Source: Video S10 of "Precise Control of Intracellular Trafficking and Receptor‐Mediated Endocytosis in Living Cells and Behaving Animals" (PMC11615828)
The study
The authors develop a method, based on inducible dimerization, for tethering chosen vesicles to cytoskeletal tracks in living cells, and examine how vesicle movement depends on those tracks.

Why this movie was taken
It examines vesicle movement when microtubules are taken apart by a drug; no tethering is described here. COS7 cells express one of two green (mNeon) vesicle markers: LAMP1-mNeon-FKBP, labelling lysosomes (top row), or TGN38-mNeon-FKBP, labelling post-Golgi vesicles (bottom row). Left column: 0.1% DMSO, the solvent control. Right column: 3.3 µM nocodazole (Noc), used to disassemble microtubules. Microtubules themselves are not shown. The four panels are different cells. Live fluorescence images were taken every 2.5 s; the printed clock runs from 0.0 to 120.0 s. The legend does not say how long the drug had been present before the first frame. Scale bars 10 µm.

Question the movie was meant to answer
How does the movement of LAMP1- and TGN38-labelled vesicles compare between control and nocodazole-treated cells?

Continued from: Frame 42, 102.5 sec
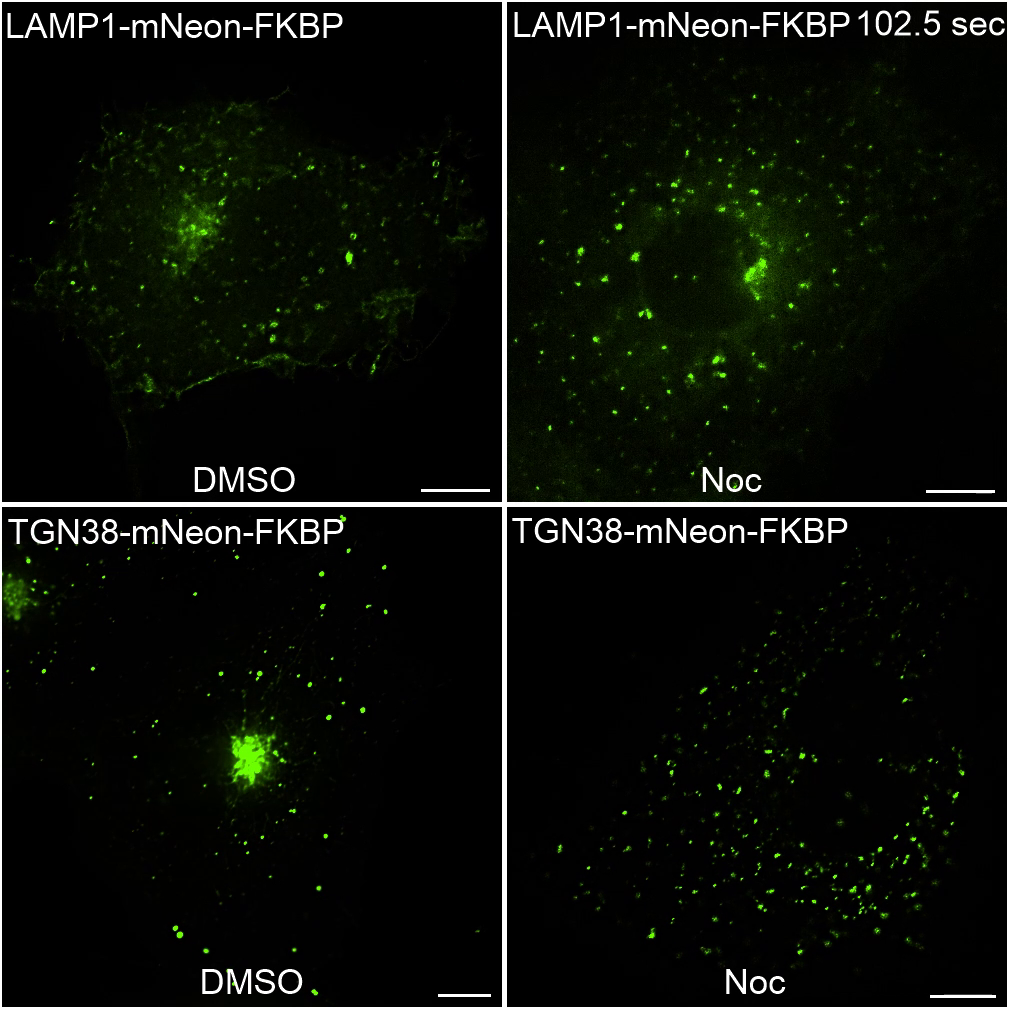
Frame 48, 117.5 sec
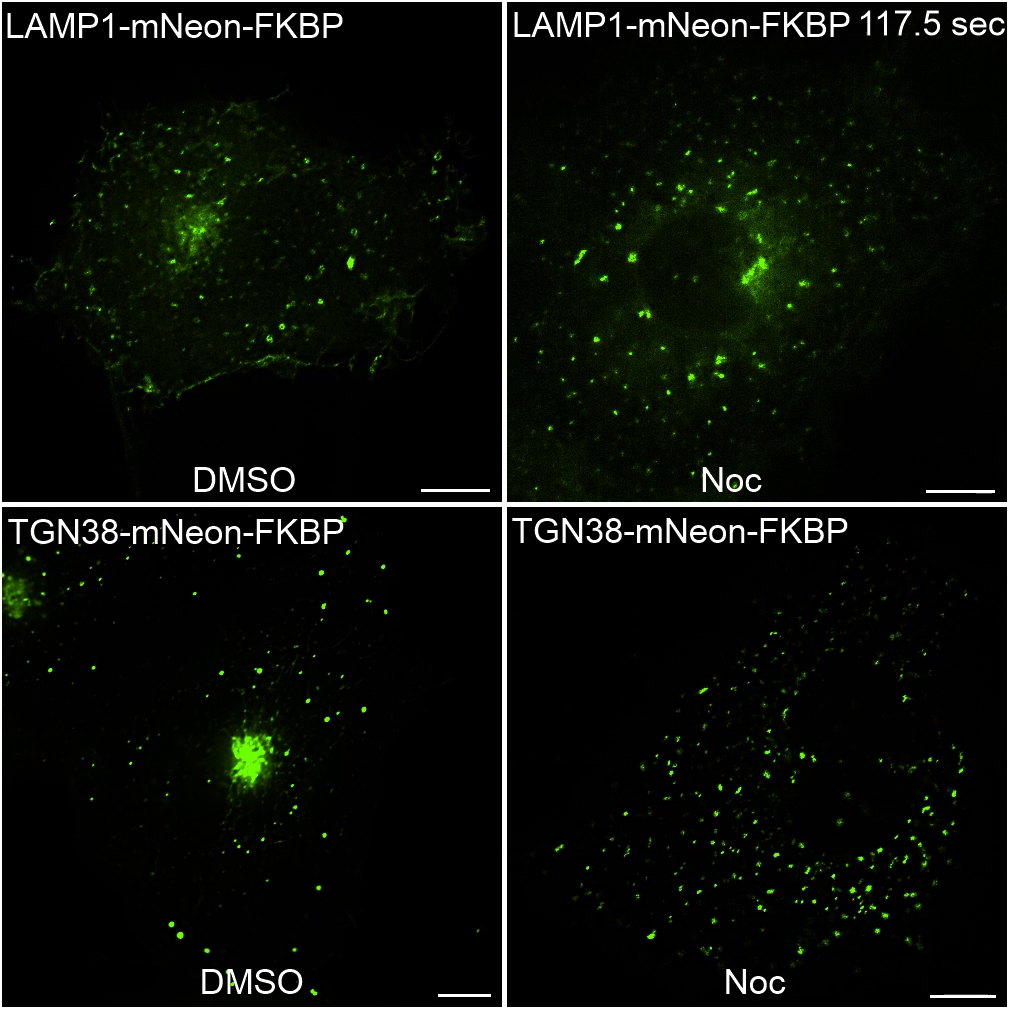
The nocodazole-treated cell makes its clearest exception to confinement. The compact LAMP1 body that had put out a tail lengthens from about 1.3 to 3 µm between 105 and 110 s and becomes a thin rod. Over the same seconds a smaller LAMP1 organelle travels almost 3 µm toward it, at about 0.4 µm/s, and at 110 s is no longer separate from the rod's tip. The two have probably joined or docked, perhaps through a membrane tether; surviving microtubules or actin could supply the force. In other cells, actin assembled on autolysosomes draws out tubules (PMC6697732). The juxtanuclear cluster becomes more bar-shaped without travelling, and TGN38 spots keep their pattern.

In the control, small lysosomes near the cell edge change spacing but pass too close together to keep their identities. The ring near the largest lysosome remains paused about 3 µm from it. The bright TGN38 spot that has been moving inward covers another 3 µm toward the TGN, and a close pair of TGN38 spots near the cell edge separates by about 1 µm.

Nocodazole therefore removes most long transport, though not every directed move; microtubules are unlabelled, so some may survive.

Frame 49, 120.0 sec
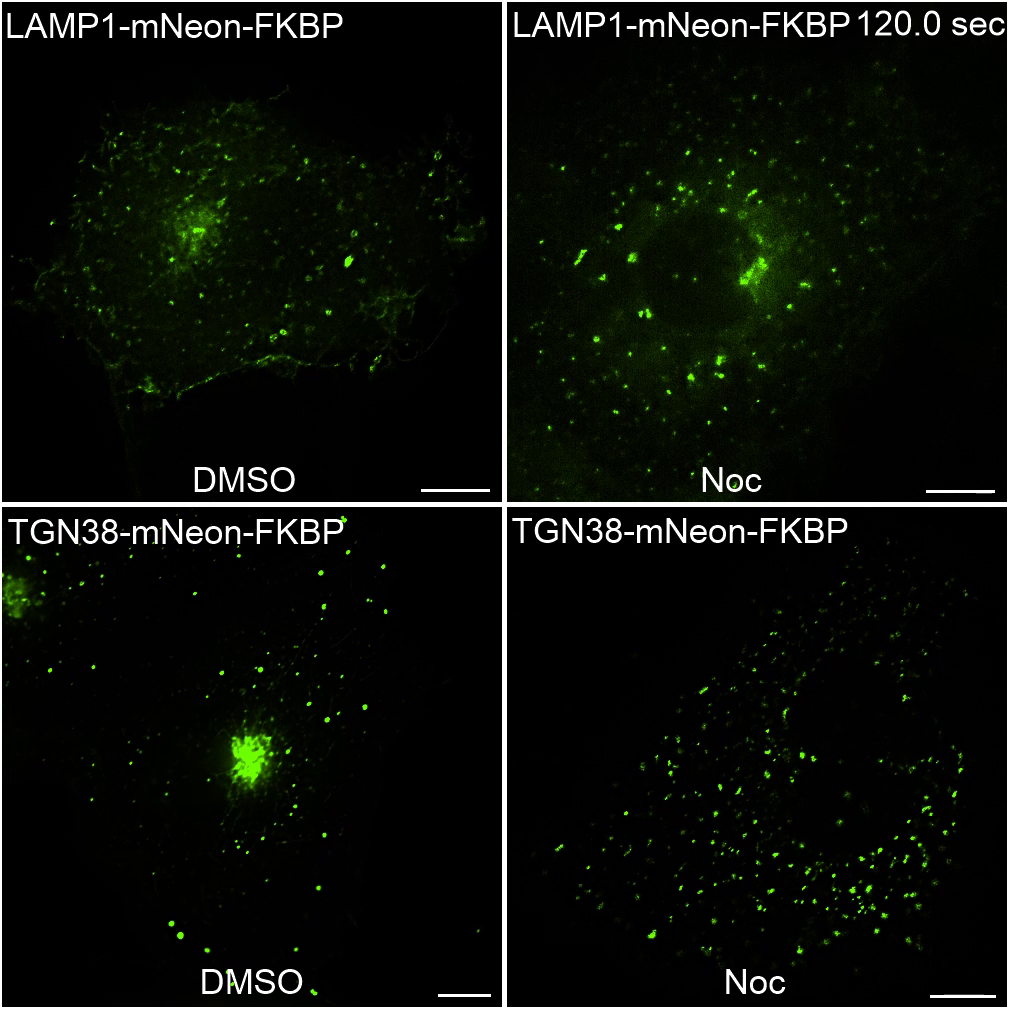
The control cell is still moving individual lysosomes in the last 2.5 s. Two LAMP1 rings near the cell edge, probably the previously paused ring and the neighbour between it and the edge, close the gap between them from about 2.6 to 1.6 µm. A compact organelle closer to the largest lysosome appears to shift almost 2 µm toward the edge, though one interval cannot confirm its identity. That would be about 0.75 µm/s, similar to the earlier traced run. Other LAMP1 organelles nearby hold position, so cell or stage drift cannot explain these moves; independent motor engagement probably can.

The largest lysosome tilts slightly without travelling, and the ring about 3 µm away remains paused. In nocodazole, the LAMP1 rod, juxtanuclear cluster and scattered TGN38 spots stay in place. The control TGN and its bright spots also barely move in this single interval, but several of those spots had travelled 5 to 12 µm since the start, unlike any nocodazole TGN38 spot. The recording therefore supports microtubule-dependent long-range movement for both markers, with the caution that dispersed TGN fragments and post-Golgi vesicles may not be the same population.

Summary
Microtubules give COS7 vesicles tracks along which motors can carry them in intermittent runs. In the control, small LAMP1 organelles change neighbours throughout the 120 s, while their juxtanuclear cluster persists, as expected if inward and outward traffic roughly balance. The clearest lysosome run comes between 72.5 and 77.5 s: one ring-shaped lysosome moves nearly 4 µm, then pauses. Another approaches the largest lysosome by about 2 µm before 102.5 s and stops.

The control TGN stays compact, but TGN38 vesicles around it travel. One runs almost 5 µm outward between 15 and 27.5 s. Two bright spots move inward in bouts, one by about 12 µm over the recording and one by about 10 µm, reaching the TGN edge near 100 s. Over the whole movie the control vesicles trace long lines converging on the TGN.

In nocodazole, TGN38 is already scattered at 0 s. In other cells the drug turns the Golgi ribbon into separate stacks (PMC3605407), so it had probably acted before recording. LAMP1 organelles, including a juxtanuclear cluster, and TGN38 spots then mostly keep their neighbours through 120 s. The main exception is a LAMP1 body that lengthens into a rod at 105–110 s as a smaller organelle travels almost 3 µm to meet it.

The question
The movie answers it for both markers: movement is much reduced in nocodazole. In each 15 s stretch from 12.5 to 117.5 s, roughly a fifth to a quarter of followed control spots move more than 1 µm, against no more than a few per cent of nocodazole LAMP1 spots, and nocodazole TGN38 is similarly confined. After 30 s, a spot is still found within 0.5 µm of the old position for 42% of LAMP1 spots in control and 72% in nocodazole, and for 32% and 76% of TGN38 spots (about 10% expected by chance). The TGN38 contrast is thus at least as strong as the LAMP1 one. This supports microtubule-dependent long-range movement.

Many nocodazole TGN38 spots may be TGN fragments, so the two TGN38 populations may not be equivalent. Runs faster than about 0.6 µm/s are easily lost at 2.5 s intervals. One field per condition and unlabelled microtubules also limit the conclusion.

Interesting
1. The largest control lysosome turns in one direction through roughly a half-turn between 50 and 102.5 s while staying within about a micron. Opposing motors, membrane contacts or pushes from neighbours could turn and hold it. I am fairly confident in the turning, less so around 72.5–77.5 s when its outline is compact. Fast volumetric imaging with labelled microtubules and ER, plus dynein or kinesin inhibition, would test this.

2. In nocodazole, a LAMP1 body puts out a beaded tail near 100 s, becomes a 3 µm rod by 110 s and is met at its tip by a small organelle. A membrane tether, surviving microtubules or actin could draw them together. The movement is clear; fusion and force are not. Tubulin staining, actin inhibition and a luminal content-mixing dye would separate these.

3. Two bright control TGN38 spots near the cell's edge are about 3.7 µm apart at 0 s, come within about 1.5 µm by 27.5 s, stay side by side until 102.5 s and are 2.7 µm apart at 120 s. They may pair without merging, perhaps on a shared track. I am fairly sure of the spacing, less of the mechanism. Faster imaging with labelled microtubules, and photoactivating one spot to detect exchange, would test this.

